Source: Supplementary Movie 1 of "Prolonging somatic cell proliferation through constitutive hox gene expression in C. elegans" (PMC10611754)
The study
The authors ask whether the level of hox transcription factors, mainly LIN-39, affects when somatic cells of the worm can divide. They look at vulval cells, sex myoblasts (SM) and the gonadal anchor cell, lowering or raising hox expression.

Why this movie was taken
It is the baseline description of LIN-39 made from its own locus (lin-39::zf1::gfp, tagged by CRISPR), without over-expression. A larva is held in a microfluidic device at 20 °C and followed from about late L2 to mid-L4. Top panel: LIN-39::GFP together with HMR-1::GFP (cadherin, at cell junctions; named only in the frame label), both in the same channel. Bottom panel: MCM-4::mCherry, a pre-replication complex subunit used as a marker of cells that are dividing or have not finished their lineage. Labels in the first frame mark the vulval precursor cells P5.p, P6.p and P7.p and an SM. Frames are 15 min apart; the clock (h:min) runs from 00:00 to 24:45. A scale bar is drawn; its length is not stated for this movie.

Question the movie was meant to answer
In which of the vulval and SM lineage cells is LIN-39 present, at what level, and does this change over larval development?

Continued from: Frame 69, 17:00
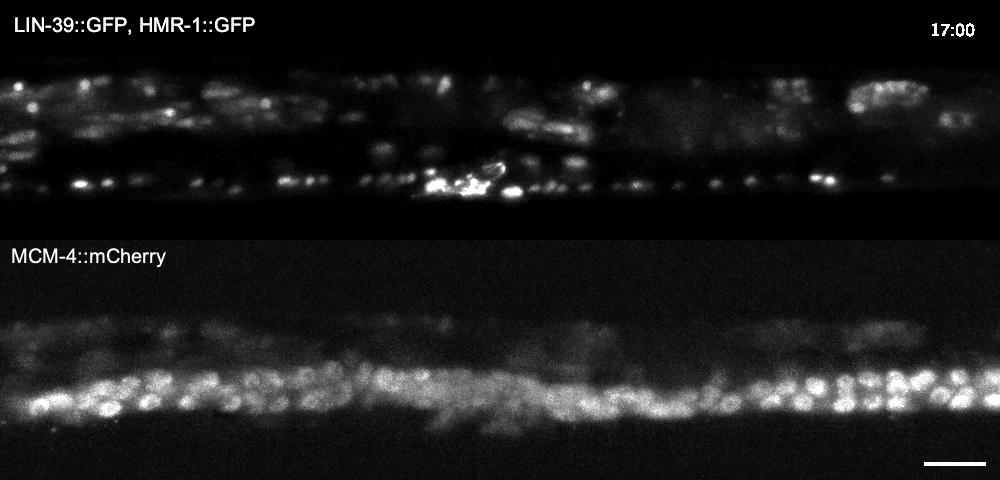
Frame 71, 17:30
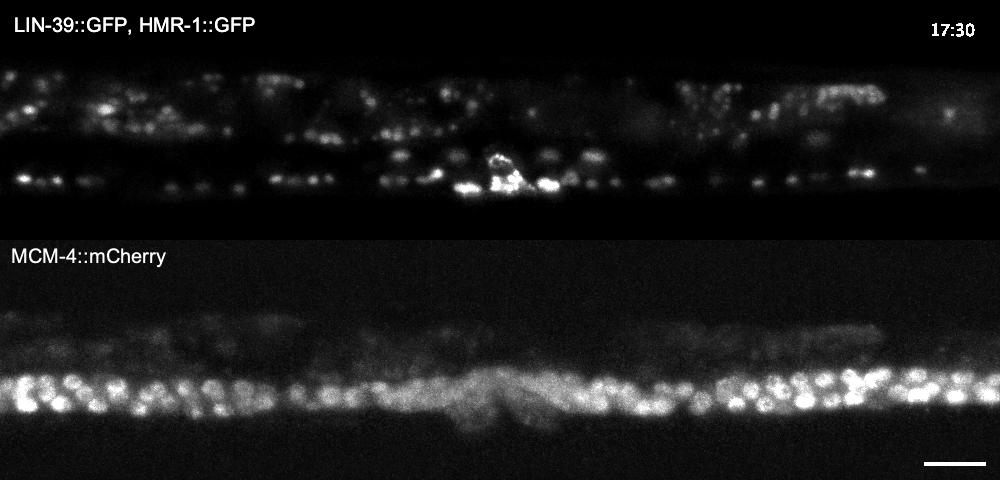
The contraction and tilt at 17:00 were temporary: the larva relaxes its anterior body wall and the vulva straightens, with no division in either lineage. The anterior LIN-39-positive cord nuclei draw away from the vulva over both steps, with the bright anterior ones ending roughly a quarter farther off, while the posterior bright pair barely changes its distance. The HMR-1 arch is already upright by 17:15 and by 17:30 encloses a clear dark lumen. Its apex hardly moves as its epidermal base slides posteriorly beneath it, again as expected if the apex is held by the uterus.

All four SM products are still single, now about 7.5 to 8 h after their last divisions, and keep their overall span. The anterior pair is distinct again, so its faintness at 17:00 was not lasting LIN-39 loss. Both outer cells are brighter than the inner ones, which supports the difference suggested at 13:30.

MCM-4 again resolves into two clusters flanking the cleft, dimmer than the germline. These are the inner, LIN-39-poor vulval cells; the flanking groups with bright LIN-39 are outer cells and carry less MCM-4. Neither kind has divided for hours, so MCM-4 lingers in both and LIN-39 level does not predict it simply.

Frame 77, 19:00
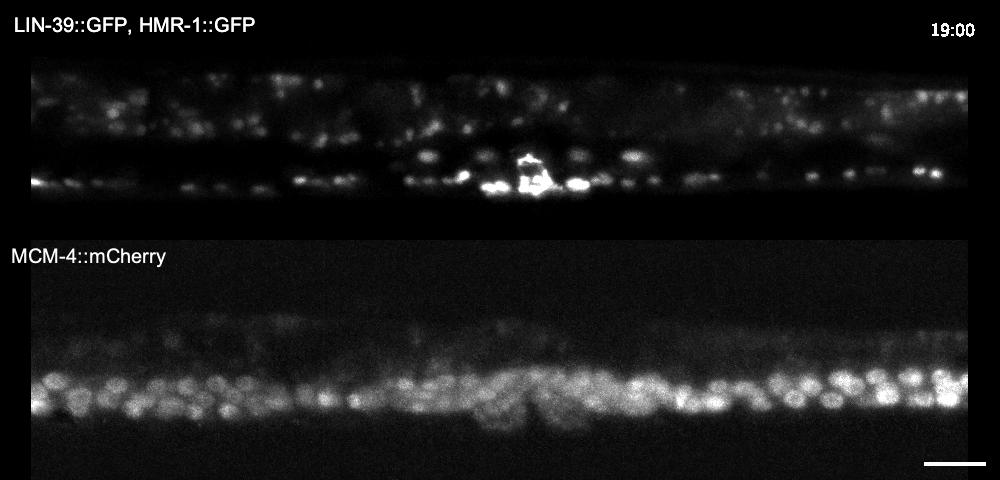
The larva goes through another contraction and relaxation, while the sex-muscle lineage and vulva show no visible division. At 18:00 the body wall shortens, mainly anteriorly, and the posterior SM products come closer to the vulva. At 18:15 the gonad's posterior end enters the field, so the germline slides as well. By 19:00 the posterior LIN-39-positive cord nuclei lie about a tenth farther from the vulva than at 17:30, so the outermost SM product's similar shift is probably stretch, not migration.

All four SM products are single, 9 to 9.75 h after their last divisions, twice the earlier interval. The delay need not mean that they have stopped: MCM-4 still tends to be higher at their positions than beside them, most clearly in the posterior outer cell. The vulva is also late; from other work it reaches a flat-topped lumen about 3 h after its last divisions at 20 °C (PMC4464634), yet here the arch is still pointed some 9 h after them, so this larva may be developing slowly as a whole. The outer two SM products clearly exceed the inner two in LIN-39, by about 1.6 to 2 times; this may reflect different muscle fates, which is a guess.

The HMR-1 arch stands upright over its lumen again. LIN-39 stays high in the flanking vulval groups, and MCM-4 persists beside the cleft at an unchanged level.

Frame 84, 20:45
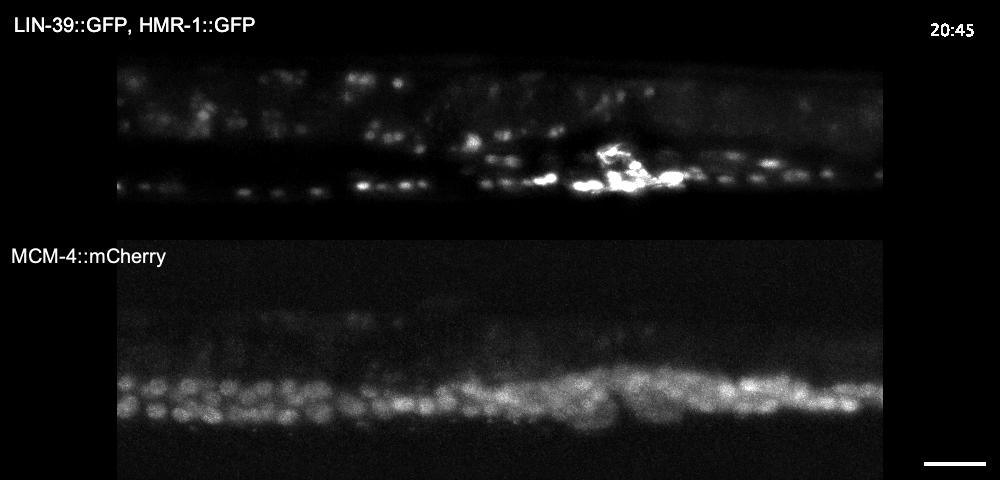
The sex-muscle lineage goes through its third division round, again starting on the posterior side. The posterior outermost SM product is single at 19:15; by 19:30 two smaller LIN-39-positive nuclei lie on either side of its former position. At 19:45 the posterior inner and the anterior outer cells both fade and blur, as in mitosis, and by 20:00 each is a pair, so four nuclei stand behind the vulva. The anterior inner cell is still single and distinct at 20:00, but only faint spots remain by 20:30 to 20:45, one beside the arch, so it has probably divided as well. The interval since round two is about 10 h.

LIN-39 does not pass equally to the daughters. The posterior outermost daughter is as bright as its mother and its sister clearly dimmer, the anterior outer daughters fall somewhat, and the inner daughters drop to about half or less of their mothers. The high cadherin signal of the vulva and the unchanged cord neurons argue against bleaching.

From 20:00 the HMR-1 arch leans anteriorly and its posterior flank spreads toward the bright LIN-39 group. Pull from the uterus probably contributes, though remodelling is possible. MCM-4 persists beside the tilted cleft.

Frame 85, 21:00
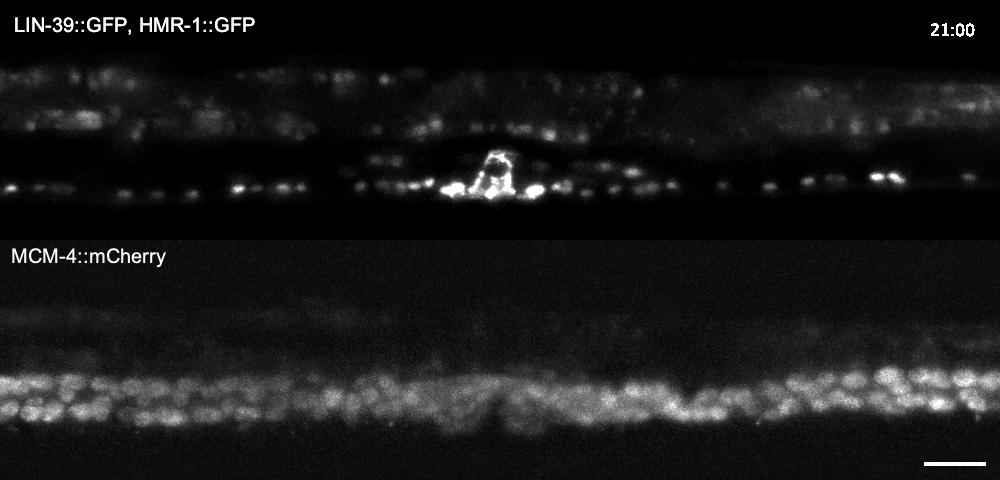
The vulva springs back upright within 15 min, so the anterior lean and spread posterior flank seen from 20:00 were mainly elastic deformation, not the remodelling I left open. The HMR-1 arch is again nearly symmetrical, with a clear dark lumen. Its apex moves posteriorly relative to its epidermal base, as expected if the uterus pulls on it. The larva may also shorten slightly behind the vulva, where LIN-39-positive cord nuclei come a little closer.

In the sex-muscle lineage, four nuclei lie in a row behind the vulva: two faint inner ones and two brighter outer ones. This strengthens the reading that both posterior cells have divided, and shows that the inner–outer LIN-39 difference survives division. The anterior outer daughters remain an adjacent pair, while the inner anterior daughters are near the limit of detection beside the vulva. SM products shift posteriorly relative to the cord, probably carried with the gonad.

MCM-4 persists in two clusters beside the cleft, and LIN-39 stays high in the flanking vulval groups.

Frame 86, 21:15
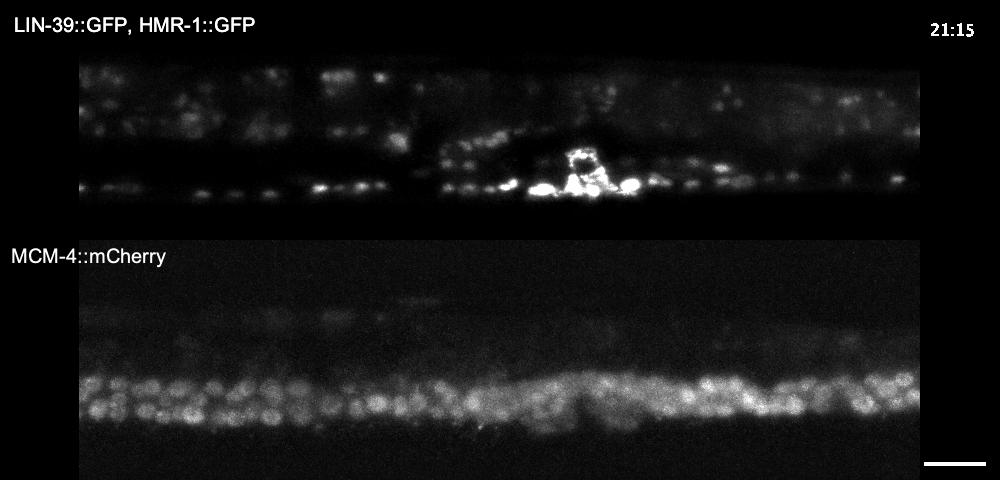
The gonad swings anteriorly and tilts the vulva with it again, another passive cycle with no new division. MCM-4-bright germline nuclei behind the vulva shift forward relative to its base, and the HMR-1 arch leans anteriorly. Its upper ring still encloses a lumen, while the posterior flank spreads toward the base as it did from 20:00. A posture that disappears at 21:00 and returns within 15 min fits elastic pull from the uterus better than remodelling.

The anterior body wall probably relaxes slightly, since LIN-39-positive cord nuclei there lie about 5% farther from the vulva. The anterior outer SM daughters remain an adjacent pair but sit nearly a fifth farther forward. Stretch alone is too small for this, so gonadal drag probably adds, although the posterior SM products hardly shift and short active migration remains possible. The brightest posterior cell keeps its LIN-39 lead over its sister, and the inner daughters on both sides of the vulva are faint but visible.

Vulval LIN-39 stays high beside the arch, and two MCM-4 clusters still flank the cleft.

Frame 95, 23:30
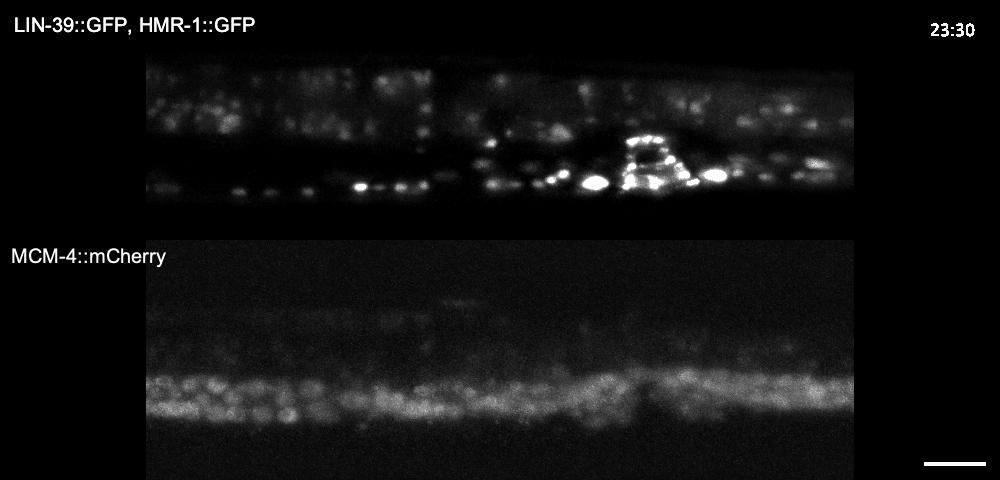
The vulval cells now enlarge their lumen, a lasting change on top of the elastic tilting. The bright LIN-39 cells on either side end about a third farther apart, slowly at first and faster after 22:45. The cord nuclei just anterior spread only about 5%, so body stretch cannot explain it. The HMR-1 arch also gains height, its top flattens and widens, and the dense base opens into separate junctional tiers with dark space between them, probably stacked rings seen from the side. The arch stands nearly upright at 22:00 and 23:00 and leans at 22:30 and 23:30, yet the widening persists. In other work, secreted chondroitin proteoglycans swell this lumen while other matrix factors restrain it (PMC7544507); neither is tested here.

LIN-39 stays high in the flanking cells. MCM-4 remains beside a broader cleft, but the germline dims too, so loss from these inner vulval cells is not shown.

The SM descendants lose LIN-39 unevenly after their last division, with no new one visible. The posterior outermost cell stays as bright as its mother, while its neighbour falls to about half of its 21:00 level or a little more. In front of the vulva the outermost daughter holds most of its signal, its sister fades to less than half, and one or two inner daughters are faint but traceable at 22:00 and 23:00. Cord neurons stay bright, so bleaching does not explain this.

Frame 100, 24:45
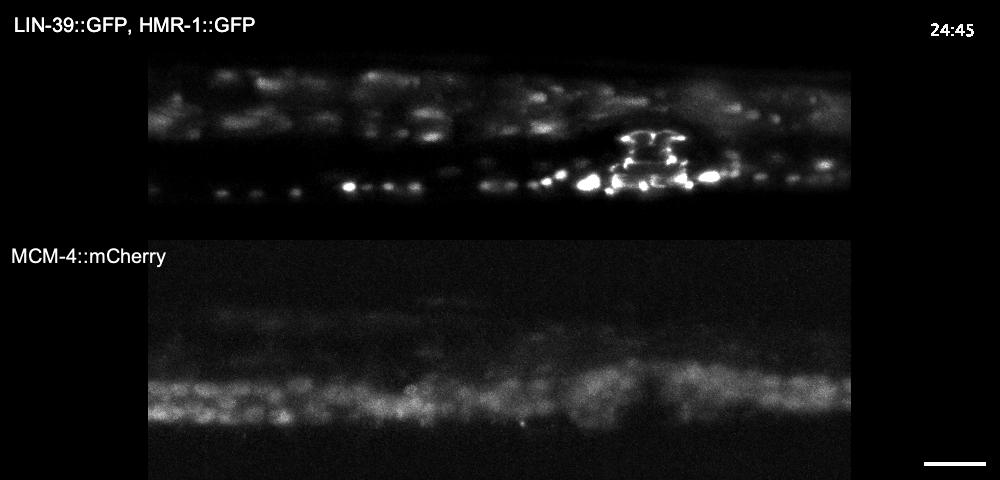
The vulva keeps shaping its lumen, but the growth is now mainly dorsal. The HMR-1 apex widens steadily to nearly twice its width, until its corners overhang a waist that barely broadens, and the base spreads only slightly. The flanking LIN-39 cells and anterior cord nuclei nearly keep their spacing, so neither stretch nor wholesale spreading explains the flare. It also progresses whether the vulva leans or stands upright, so gonadal pull is not needed. The dorsal rings probably open against the uterus while junctions restrain the waist; lumen pressure and ring contractility remain untested. At 24:45 the top forms two shallow arcs meeting in a central dip, perhaps junctions near the anchor-cell contact.

LIN-39 stays high in the outer vulval cells about 17 h after their last division, so high LIN-39 alone does not keep them dividing. MCM-4 of the inner vulval cells remains beside the cleft, faint and hard to separate from a germline that has dimmed as well. Among the SM descendants only the posterior outermost keeps strong LIN-39; the others, including those in front of the vulva, are faint, and none divides again.

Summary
The vulva and egg-laying muscles arise from neighbouring precursors that divide on different schedules around the gonad. P7.p, P5.p and P6.p divide between 02:30 and 03:15, and again by 05:15. The third round runs from about 07:15 to 10:00, outer cells first and the central pair last at about 09:45, as the row begins to invaginate. HMR-1 then outlines a dome (11:00), a steep arch (12:30), a wider lumen (from 22:45) and a dorsal flare (24:45), so shaping continues for many hours after the last vulval division.

The SM moves anteriorly and divides at about 05:15. Its daughters divide at 09:15 (posterior) and 10:00 (anterior), leaving two pairs flanking the vulva. The third round begins at 19:30 in the posterior outer cell, follows by 20:00 in the posterior inner and anterior outer cells, and probably by 20:30–20:45 in the anterior inner one.

LIN-39 starts highest in P6.p, evens out, then falls in inner vulval cells and rises in outer ones. Body contraction and gonad sliding repeatedly shift or tilt these tissues without new development.

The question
The movie answers this largely. LIN-39 is present in both lineages and does change. At 00:00 it is strongest in P6.p, weaker in P5.p and P7.p, and faint in the SM. By 06:15 the P6.p lead has gone. From 07:15 to 08:45 the outer vulval cells finish dividing, lose about half of their MCM-4 and gain LIN-39, while the inner cells, still to divide, dim in LIN-39 and keep strong MCM-4. The bright outer and dim inner pattern lasts to 24:45. SM products have nearly equal LIN-39 at 11:00; outer cells then exceed inner ones. After the third division most descendants fall to about half or less of their mothers, and only the posterior outermost stays high. So LIN-39 and continued division are not linked in one direction: it is high in outer vulval cells that have stopped and falls in most SM descendants that have stopped. Levels are relative, the brightest vulval cells are saturated, and HMR-1 shares the channel. MCM-4 lingers in the inner vulval cells long after division, so it marks exit only loosely. One unperturbed larva cannot show that LIN-39 controls division.

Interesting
1. Outer SM products carry up to twice the LIN-39 of inner ones before the last division, and the posterior outermost daughter keeps it while its sister dims. This could reflect vulval versus uterine muscle fate. The difference is fairly sure, its meaning a guess. Quantify LIN-39 per nucleus alongside a muscle-fate reporter, then lower LIN-39 in the outer cells.

2. The last SM interval is about 10 h against 4–5 h before. A specific delay is possible, but the vulva also slows: it needs about 12 h from its last divisions to a flat-topped lumen, which takes about 3 h in other work at 20 °C (PMC4464634), although its own divisions came only 2–2.5 h apart. The larva as a whole may therefore have slowed in L4. Image many larvae, scale SM timing to vulval stage, and add a CDK activity sensor, which in other work separates SM cells that will divide again from those that have stopped (PMC7880687).

3. The vulva tilts and recovers with gonad movement (16:00, 21:00–21:15), yet its dorsal flare progresses regardless. This suggests elastic attachment to the uterus and independent shaping forces. The coupling is probable, the force source unknown. Ablate the anchor cell or uterine contact, and separately block chondroitin secretion or vulval actomyosin.

